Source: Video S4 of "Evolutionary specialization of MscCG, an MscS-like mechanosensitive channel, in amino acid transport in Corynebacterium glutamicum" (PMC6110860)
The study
The authors prepare giant spheroplasts (enlarged cells with much of the cell wall removed) of Corynebacterium glutamicum, record mechanosensitive channels in their membrane, and measure mechanical properties of this membrane and of the E. coli spheroplast membrane by micropipette aspiration.

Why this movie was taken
It is the E. coli recording of the aspiration experiment; a companion movie shows C. glutamicum. A membrane patch from an E. coli giant spheroplast sits inside a conical glass pipette, and constant negative pressure steps of -10, -20, -30 and -40 mmHg are applied through the pipette. Strain is not stated. Single panel, greyscale, apparently transmitted light with no fluorescent marker, on a Zeiss LSM 700 confocal microscope with a 63x water objective. The pipette tip points left. Scale bar 1 µm. Frame interval and the times of the pressure steps are not given, and no clock or pressure is printed in the frames shown.

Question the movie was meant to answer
What, if anything, happens to the position and shape of the membrane patch in the pipette as suction is stepped?

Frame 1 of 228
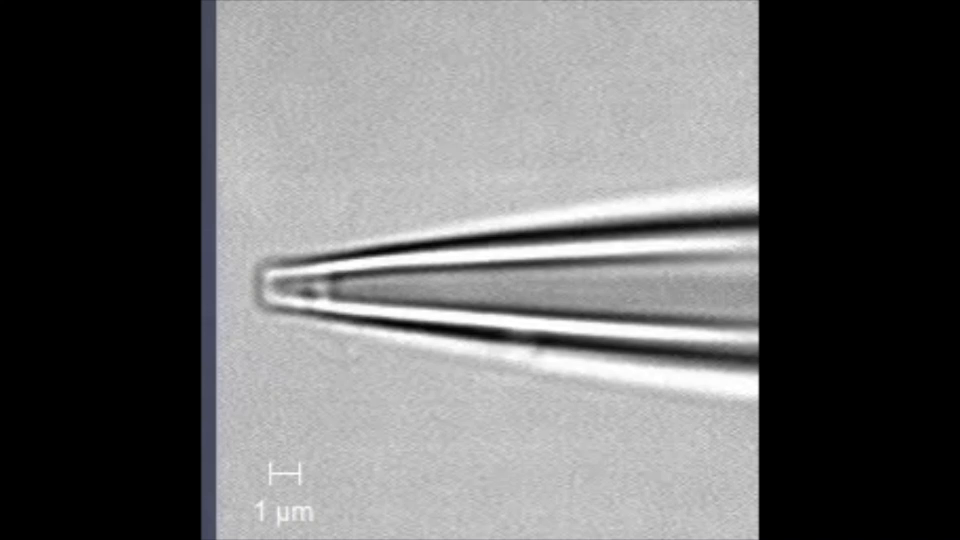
An E. coli giant spheroplast has given up a small patch of its envelope to a glass pipette, where the membrane seals to the inner wall and spans the lumen like a diaphragm. Giant E. coli spheroplasts are usually made by blocking division and then digesting the peptidoglycan, so this patch probably carries lipid bilayer, membrane proteins and perhaps outer-membrane remnants, but little of the wall that normally bears turgor. In living E. coli, an osmotic downshock drives water in and raises membrane tension, and MscS and then MscL open to release solutes before the cell lyses. Suction imitates that load: by Laplace's law, tension depends on both pressure and the patch's radius of curvature, so a stiff membrane and a compliant or slipping one can feel different tensions at the same pressure.

At present the patch sits about 2 µm inside the tip, where a thin refractile band crosses a lumen roughly 1 µm wide. It looks nearly flat, suggesting little net pressure across it, although the applied pressure is not shown and a shallow dome would be hard to resolve at this size. Small, uneven contrast on its tip side may be attached envelope or cytoplasmic material. The lumen behind it is clear.

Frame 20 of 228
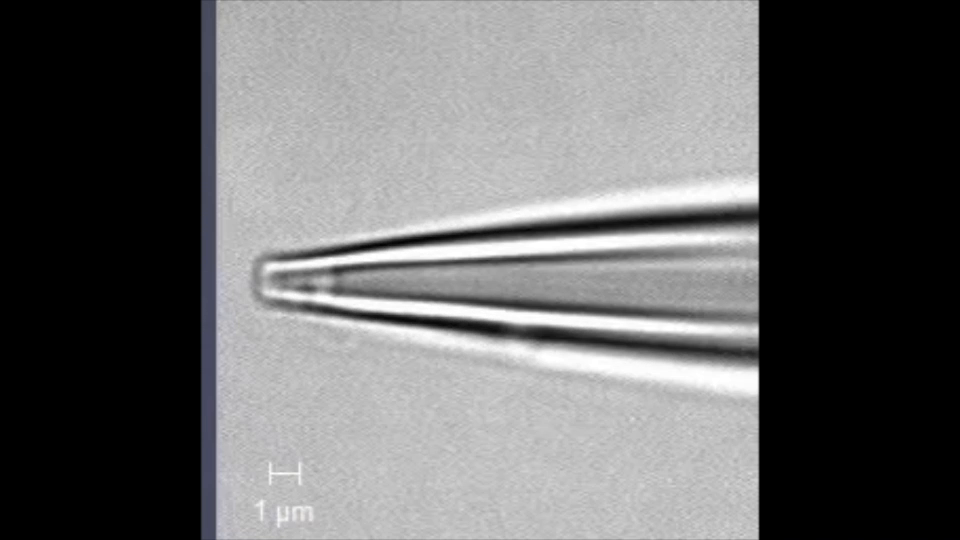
The membrane patch has just been pulled inward: between one recorded image and the next, its inner face jumps about 0.25 µm deeper into the pipette, from about 2.5 to 2.8 µm behind the mouth. The mouth and the dark material on the patch's tip side stay where they were, so the membrane itself has moved along the glass axis, separately from the slow sideways drift of the whole pipette. Until this step the patch had stayed flat and still.

So abrupt an advance, ending in a new steady-looking position, is what a suction step should produce, and this is probably the first one, although the movie carries no pressure record. The face changes from flat to very slightly bowed, and the band also shifts by about 0.1 to 0.2 µm where it meets the walls, so bowing alone does not explain the advance. In a flat, slack-free patch this wide, -10 mmHg should bow a bilayer of typical stiffness (about 0.2 N/m) by only about 0.05 µm. The larger shift therefore suggests that slack was pulled out or that the rim moved on the glass.

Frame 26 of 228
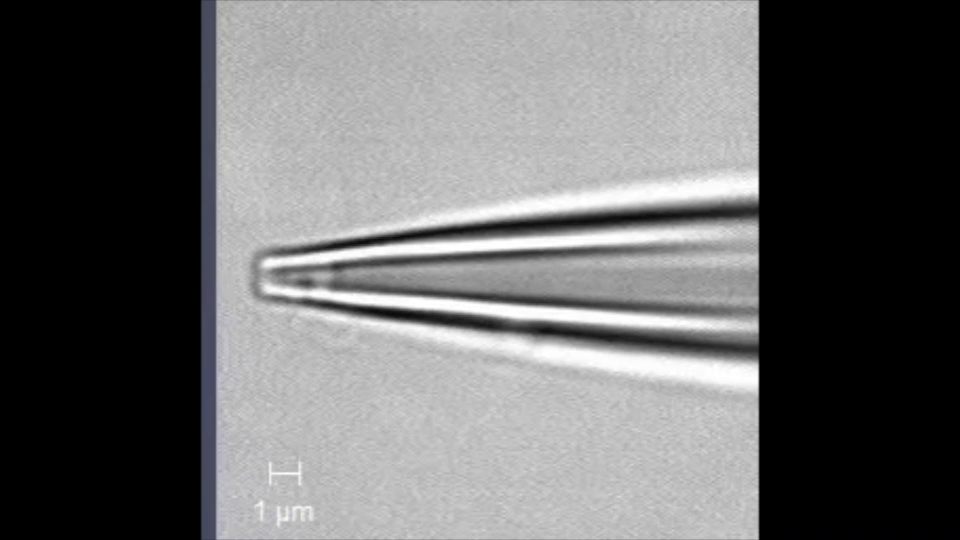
The membrane patch holds its newly displaced position. Its inner face stays about 2.8 µm behind the mouth, a quarter of a micrometre deeper than before the jump, and it neither springs back nor runs on down the pipette. The whole pipette drifts sideways by nearly 0.2 µm and carries the patch with it, so this drift is not membrane sliding.

A sustained inward offset fits a pull that is still on and is now balanced. Once slack is taken up, membrane tension and adhesion of the rim to the glass can carry the load between them, and the patch stops. A viscous rim with too little adhesion would be expected to keep creeping under constant suction, and none is seen in these few images. The bow is shallow, about 0.06 µm, close to what stretch of a bilayer would give at a small load. How the load is shared between tension and rim cannot be told from position alone, and the pressure is unknown.

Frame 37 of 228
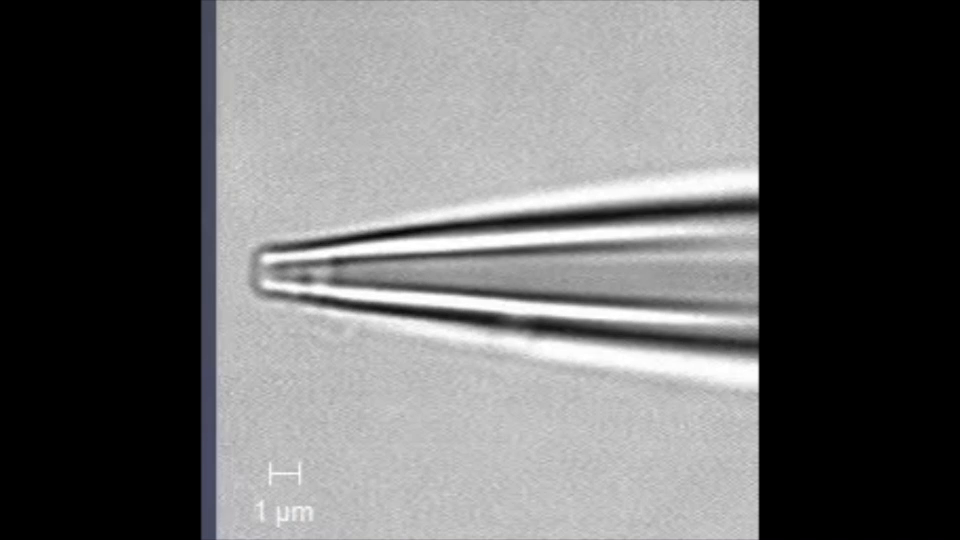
The membrane patch stays drawn in, with no visible creep. Its inner face remains about 2.75 to 2.8 µm behind the mouth, any further advance over this interval is well under 0.1 µm, and the bow stays near 0.05 µm. The pipette drifts sideways by a little over 0.1 µm and takes the patch along. The lumen behind stays clear, so no membrane tongue or vesicle has been pulled off.

The first displacement was therefore quick and self-limiting. That is how an elastic sheet behaves once its slack is gone, or a rim that has moved to a place where adhesion can hold it; a freely sliding seal would go on moving. The gap between the membrane and the dark material on its tip side is now longer than at the start, which shows that the membrane moved away from this material and did not drag it along. Channel opening would not be visible in this image.

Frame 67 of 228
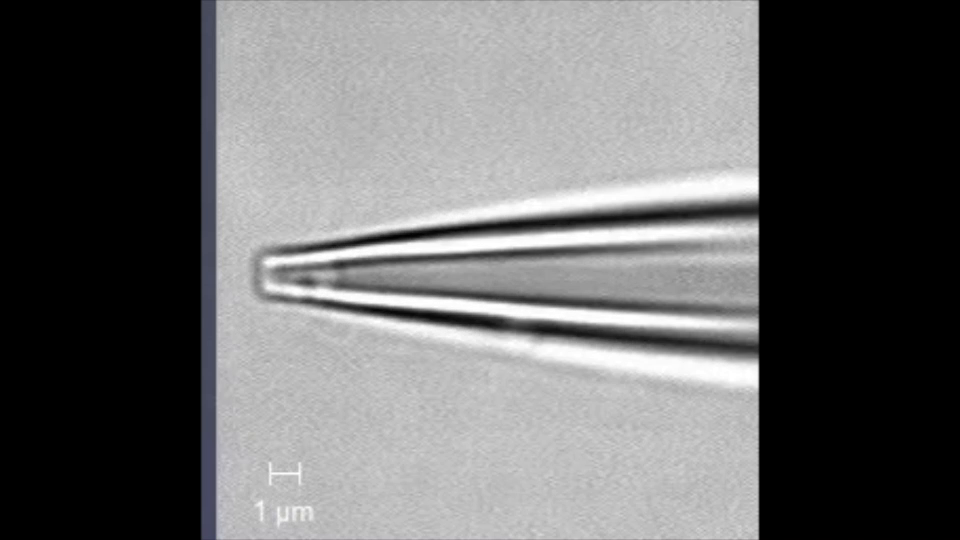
The membrane patch remains drawn in and its face becomes a little rounder. The centre lies about 2.8 µm behind the mouth, perhaps 0.05 µm deeper than before, while the edges at the walls hardly move, so the bow grows from about 0.05 to about 0.12 µm. The change is small, gradual and near the resolution limit, and some focus change goes with it.

A centre that advances more than its rim is expected when a held membrane stretches or gives up remaining slack under suction. Whether the load rose here or the patch relaxed slowly under the same load cannot be told. For a pinned, initially flat patch with the stiffness of a fluid bilayer (about 0.2 N/m), -10 mmHg should give a bow near 0.05 µm at roughly 2 mN/m. A bow twice as deep points to more suction, a softer envelope or some spare area. In excised liposome patches, measured area stiffness was only about 0.03 to 0.075 N/m, depending on lipid (PMC9861469), so a deeper bow than the textbook estimate need not surprise.

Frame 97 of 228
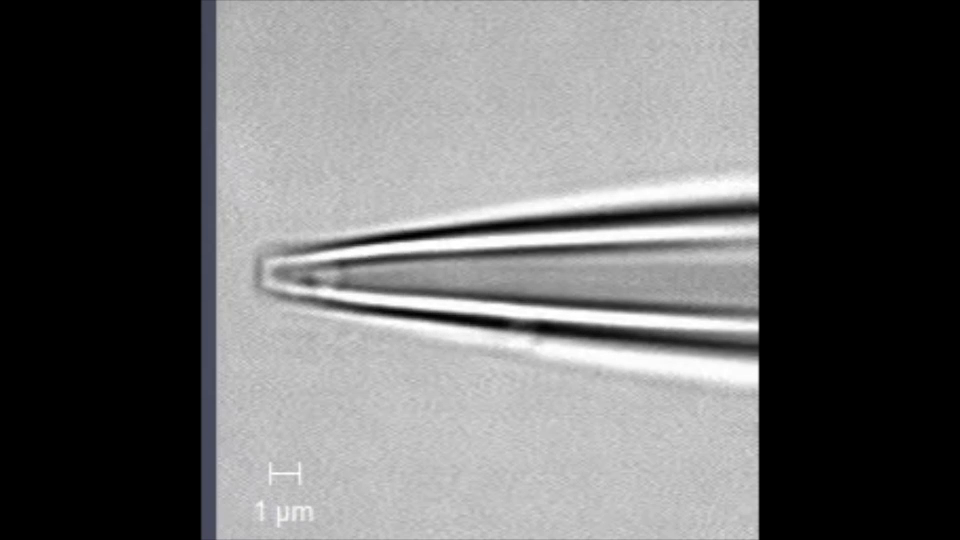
The E. coli patch keeps its bowed, drawn-in state. The centre lies about 2.85 µm behind the mouth and the bow stays near 0.12 µm. Any further advance is a few hundredths of a micrometre, comparable to the scatter between images, and the glass at the tip changes contrast at the same time. The lumen behind it stays clear.

The load is therefore still balanced. The seal probably contributes: lipid adhering to glass pulls a patch taut even without suction, with a resting tension of about 0.4 to 4 mN/m in liposome patches (PMC4812420). Such pre-tension would keep an unloaded patch flat, as this one was at first, and suction adds to it. Because of this contribution, tension calculated from the visible curvature alone would be too low while the patch is nearly flat. No separate new step stands out here, so either the pressure has not changed or its increments are too small to move this membrane visibly.

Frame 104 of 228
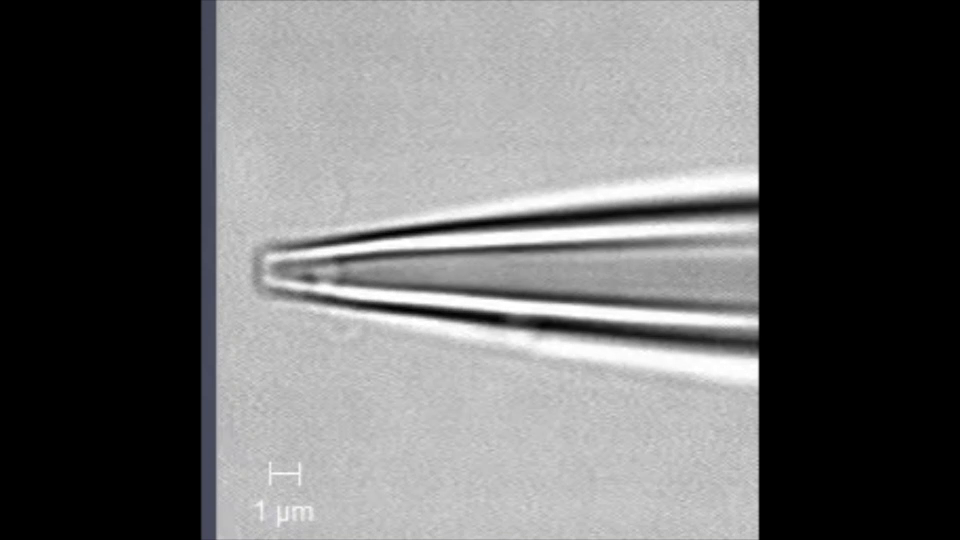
The membrane patch holds, drawn in and slightly bowed, with its centre nearly 2.9 µm behind the mouth. It has not moved measurably over these few images, while the pipette drifts sideways by just over 0.1 µm and carries the patch along. Faint arcs outside the glass level with the patch are more likely diffraction than envelope escaping past the seal.

The hold under what is probably continuing suction says that the rim resists sliding. It is likely held by many weak contacts between lipid, membrane protein and glass, which share the load around the circumference, while tension in the membrane supports the pressure across the lumen. The visible edge of the band has shifted less at one wall than at the other since the start, so these contacts may not be equally strong all round, although the blur at the glass makes this uncertain.

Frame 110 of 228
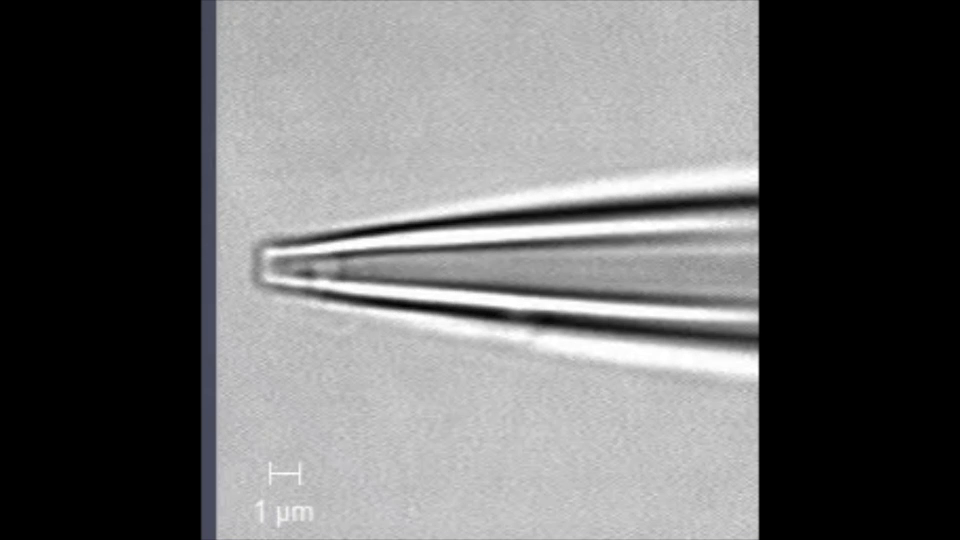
The membrane patch may be yielding slightly further. Its centre now lies about 2.93 µm behind the mouth, some 0.05 µm deeper than a few images ago and about 0.4 µm deeper than the flat patch of the opening frames. The latest change is at the limit of what can be followed, since the tip also shifts in focus; the total is not. The dark material on the tip side keeps its place, so the membrane has moved away from it.

The bow is about 0.14 µm across a lumen roughly 1 µm wide. If the rim were fixed and the membrane initially flat, that would mean an area increase of the order of 8 to 10%, more than the few per cent a bilayer usually bears before rupture. Since the band remains continuous, the shape probably includes area that was folded or slack, or membrane that came from the rim, besides true stretch. A small leak at the seal would not show.

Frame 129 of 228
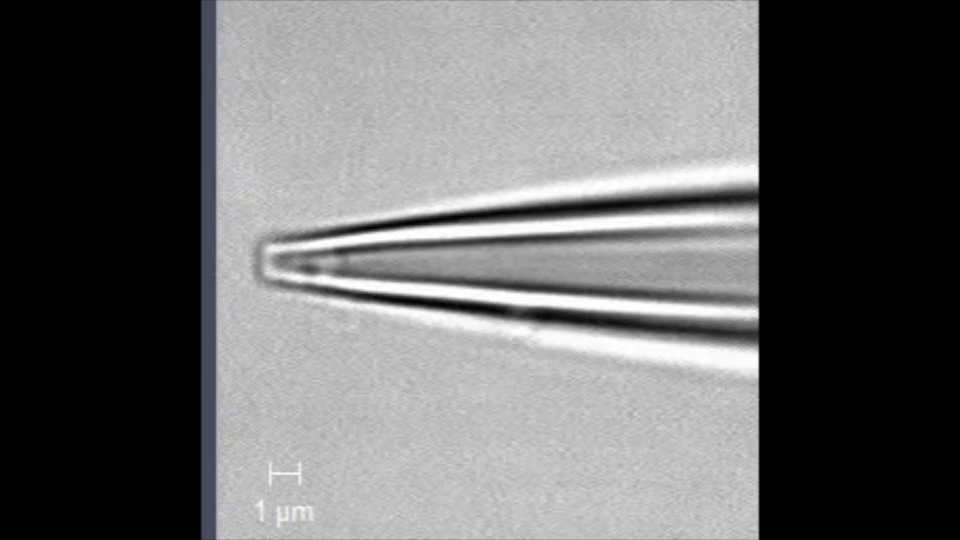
The E. coli patch is now more deeply and more clearly bowed than at any earlier point. Its centre sits about 2.95 µm behind the mouth and the bow reaches roughly 0.17 to 0.2 µm, while the band's ends at the glass have scarcely moved. The increase since the last note is small and lies close to the scatter between images, but the bow as a whole stands well clear of the flat opening shape.

Most of the inward movement still dates from the sudden jump early on. Since then the membrane has given only about 0.15 to 0.2 µm more, mainly at its centre, which is the response of a tensed sheet held at its edge. If suction has been raised in steps, each later step moved the patch far less than the first. That is expected once slack has gone: with a fixed rim the bow should grow only as about the cube root of pressure, so going from -10 to -40 mmHg would deepen it by a factor near 1.6.

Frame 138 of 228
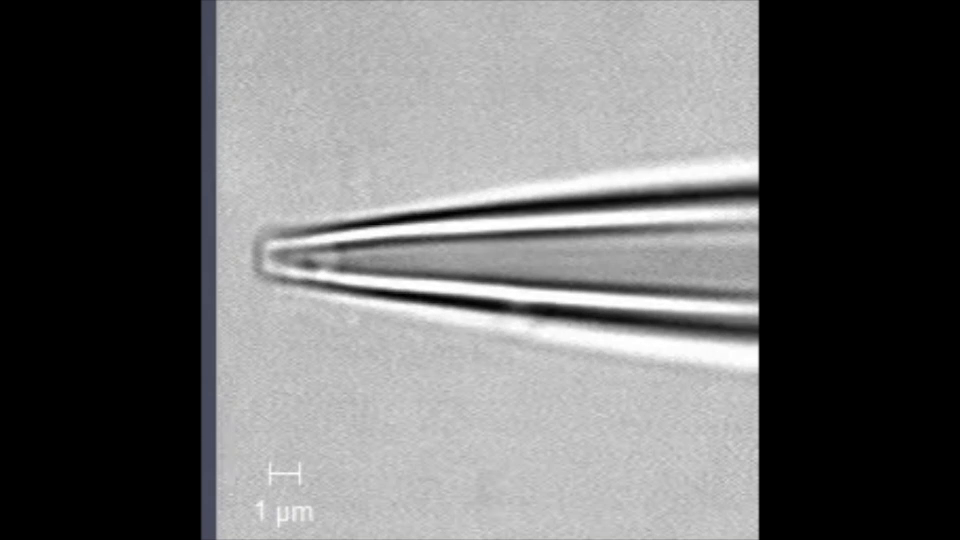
The E. coli patch eases back slightly but stays drawn in. Its centre retreats by about 0.05 µm, to roughly 2.9 µm behind the mouth, and the bow shallows from about 0.2 to about 0.14 µm. This is near the scatter between images and the tip walls soften a little, so focus may account for it. The dark material on the tip side keeps its spacing from the mouth as the whole pipette drifts sideways by about 0.16 µm.

The patch is thus not creeping inward. If the retreat is real, it could mean a lower load, or relief of tension as a little membrane slips in from the rim, but neither is recorded. The retreat is small beside the 0.35 µm or so by which the centre still exceeds its starting depth, so the pull has clearly not been removed.

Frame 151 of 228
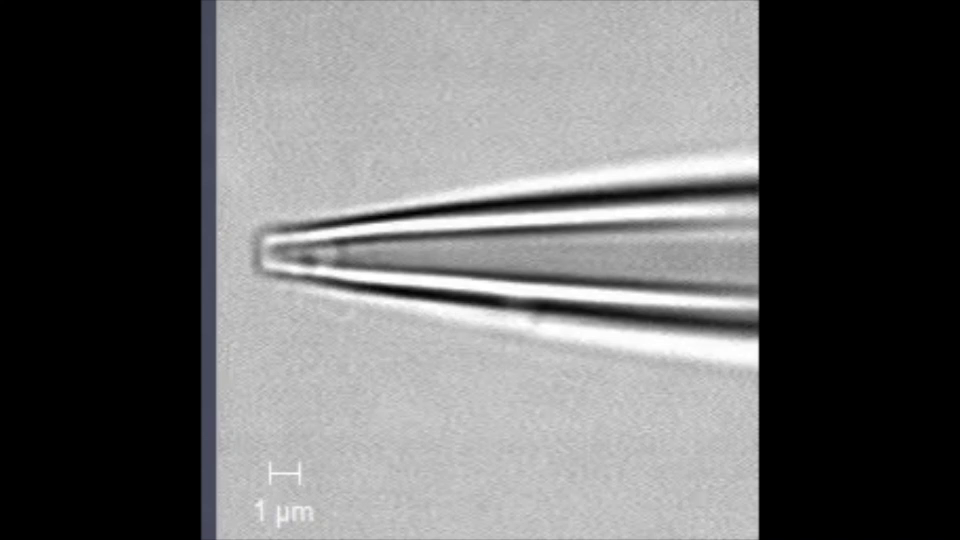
The E. coli patch keeps its inward bow without deepening it. The centre stays near 2.88 µm behind the mouth and the bow near 0.15 µm, both unchanged within the scatter between images, while the whole pipette drifts sideways by about 0.15 µm. The rounded inner edge is plain in these frames, but it formed earlier.

A dome that neither collapses nor grows shows tension and suction in balance. By Laplace's law, a bow of 0.15 µm in a lumen about 1 µm wide has a radius of curvature near 0.9 µm, so if the pressure were -40 mmHg this curvature would correspond to about 2.4 mN/m, and at -10 mmHg to about 0.6 mN/m. Pre-tension from adhesion to the glass would come on top of this. The pressure at this moment is not shown, so these values only bracket the load.

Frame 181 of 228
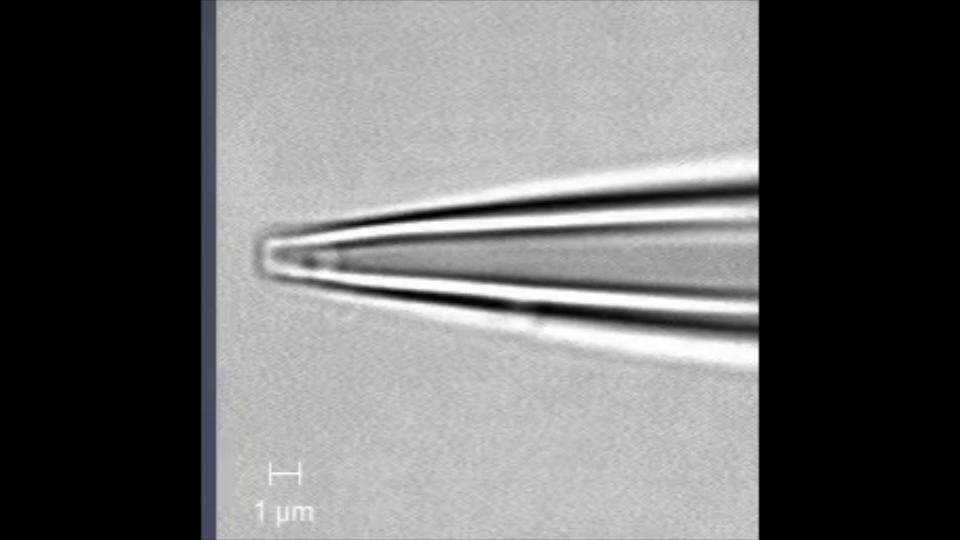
The E. coli patch holds its bowed position through this interval. The centre stays about 2.87 µm behind the mouth and the bow about 0.13 to 0.15 µm, with no progressive creep and no recoil. The blemish on the glass keeps its place along the axis to within a few hundredths of a micrometre and the pipette drifts sideways by only about 0.1 µm, so the steadiness belongs to the membrane. The lumen behind it stays clear.

Membrane tension and rim adhesion have now supported the inward displacement for most of the recording. An elastic sheet under constant load would behave this way; a seal sliding like a viscous fluid would not. The steadiness alone does not separate a stiff membrane from a well-anchored one, because both limit how far the patch can be drawn. Returning the pressure to zero would be more telling, since stretch and reversible unfolding should recover and lost anchorage should not.

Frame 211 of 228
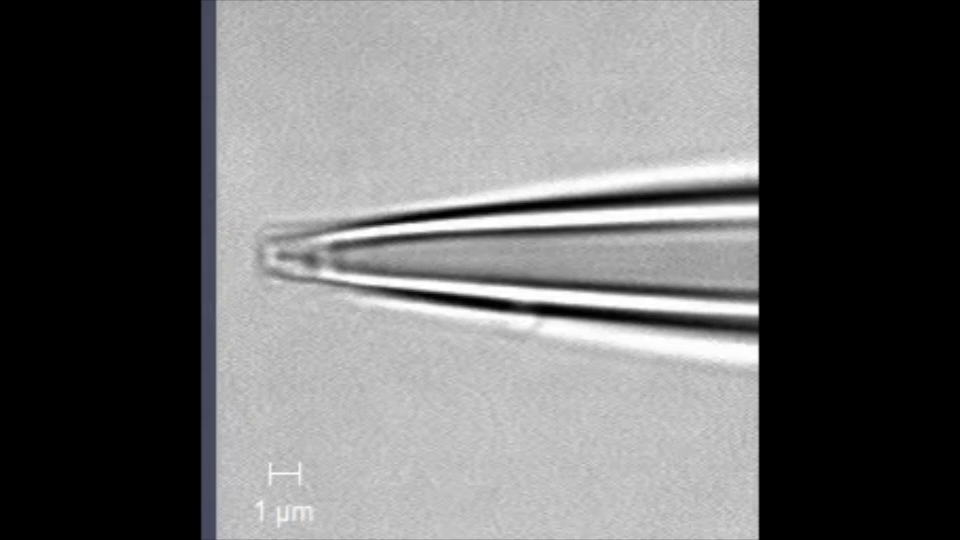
The E. coli patch has just recoiled. It keeps its bow and its place about 2.85 µm behind the mouth for nearly the whole interval, then in a single recorded image its inner face jumps about 0.3 µm back toward the tip and becomes flat. The mouth and the dark material on its tip side do not jump with it. The walls around the tip have been blurring gradually, but that slow focus change cannot produce so sudden a shift of the membrane alone.

This is what removal of suction should look like, and pressure was probably just released, though no trace is shown. The face is again about 2.5 µm behind the mouth, as at the start, so almost all of the displacement was reversible: stored tension, refolded slack or the pull of adhesion at the rim drew the membrane back. A rim that had slipped irreversibly would have left it deeper. In other work, MscL in E. coli spheroplast patches opened at about -104 mmHg (PMC13174807), so -40 mmHg would probably not open it; MscS opened near 35 mmHg in another patch preparation (PMC13622591), so its opening is possible but unseen.

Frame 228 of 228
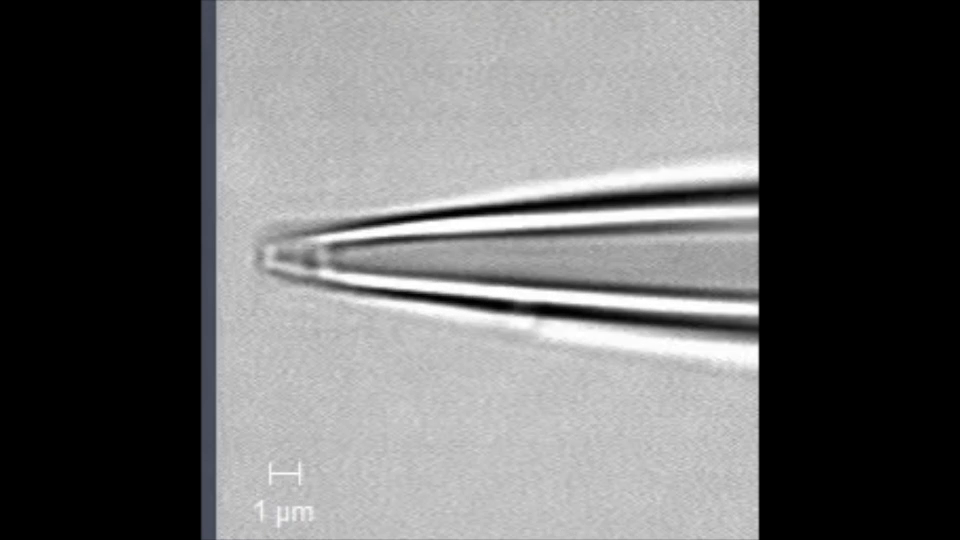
The E. coli patch stays in its recoiled, flat state to the end. Its inner face remains about 2.5 µm behind the mouth, within about 0.05 µm of where it began, and does not creep in either direction after the recoil. The band crosses the lumen almost straight, with nothing drawn in behind it. The tip walls are still blurred by focus, which limits the comparison with the opening frames but is far too small an effect to hide a lasting 0.3 µm displacement.

The whole cycle was therefore a quick inward jump, a long hold with a shallow bow, and a quick, nearly complete return. The envelope did not rupture or leave a visible tether, and its anchorage survived. Recovery this complete argues that stretch, unfolding of spare membrane or a reversible shift of the rim carried the deformation, and not permanent slip. Which of these dominated, and how stiff the membrane is, needs the pressure record and a measured curvature at each step.

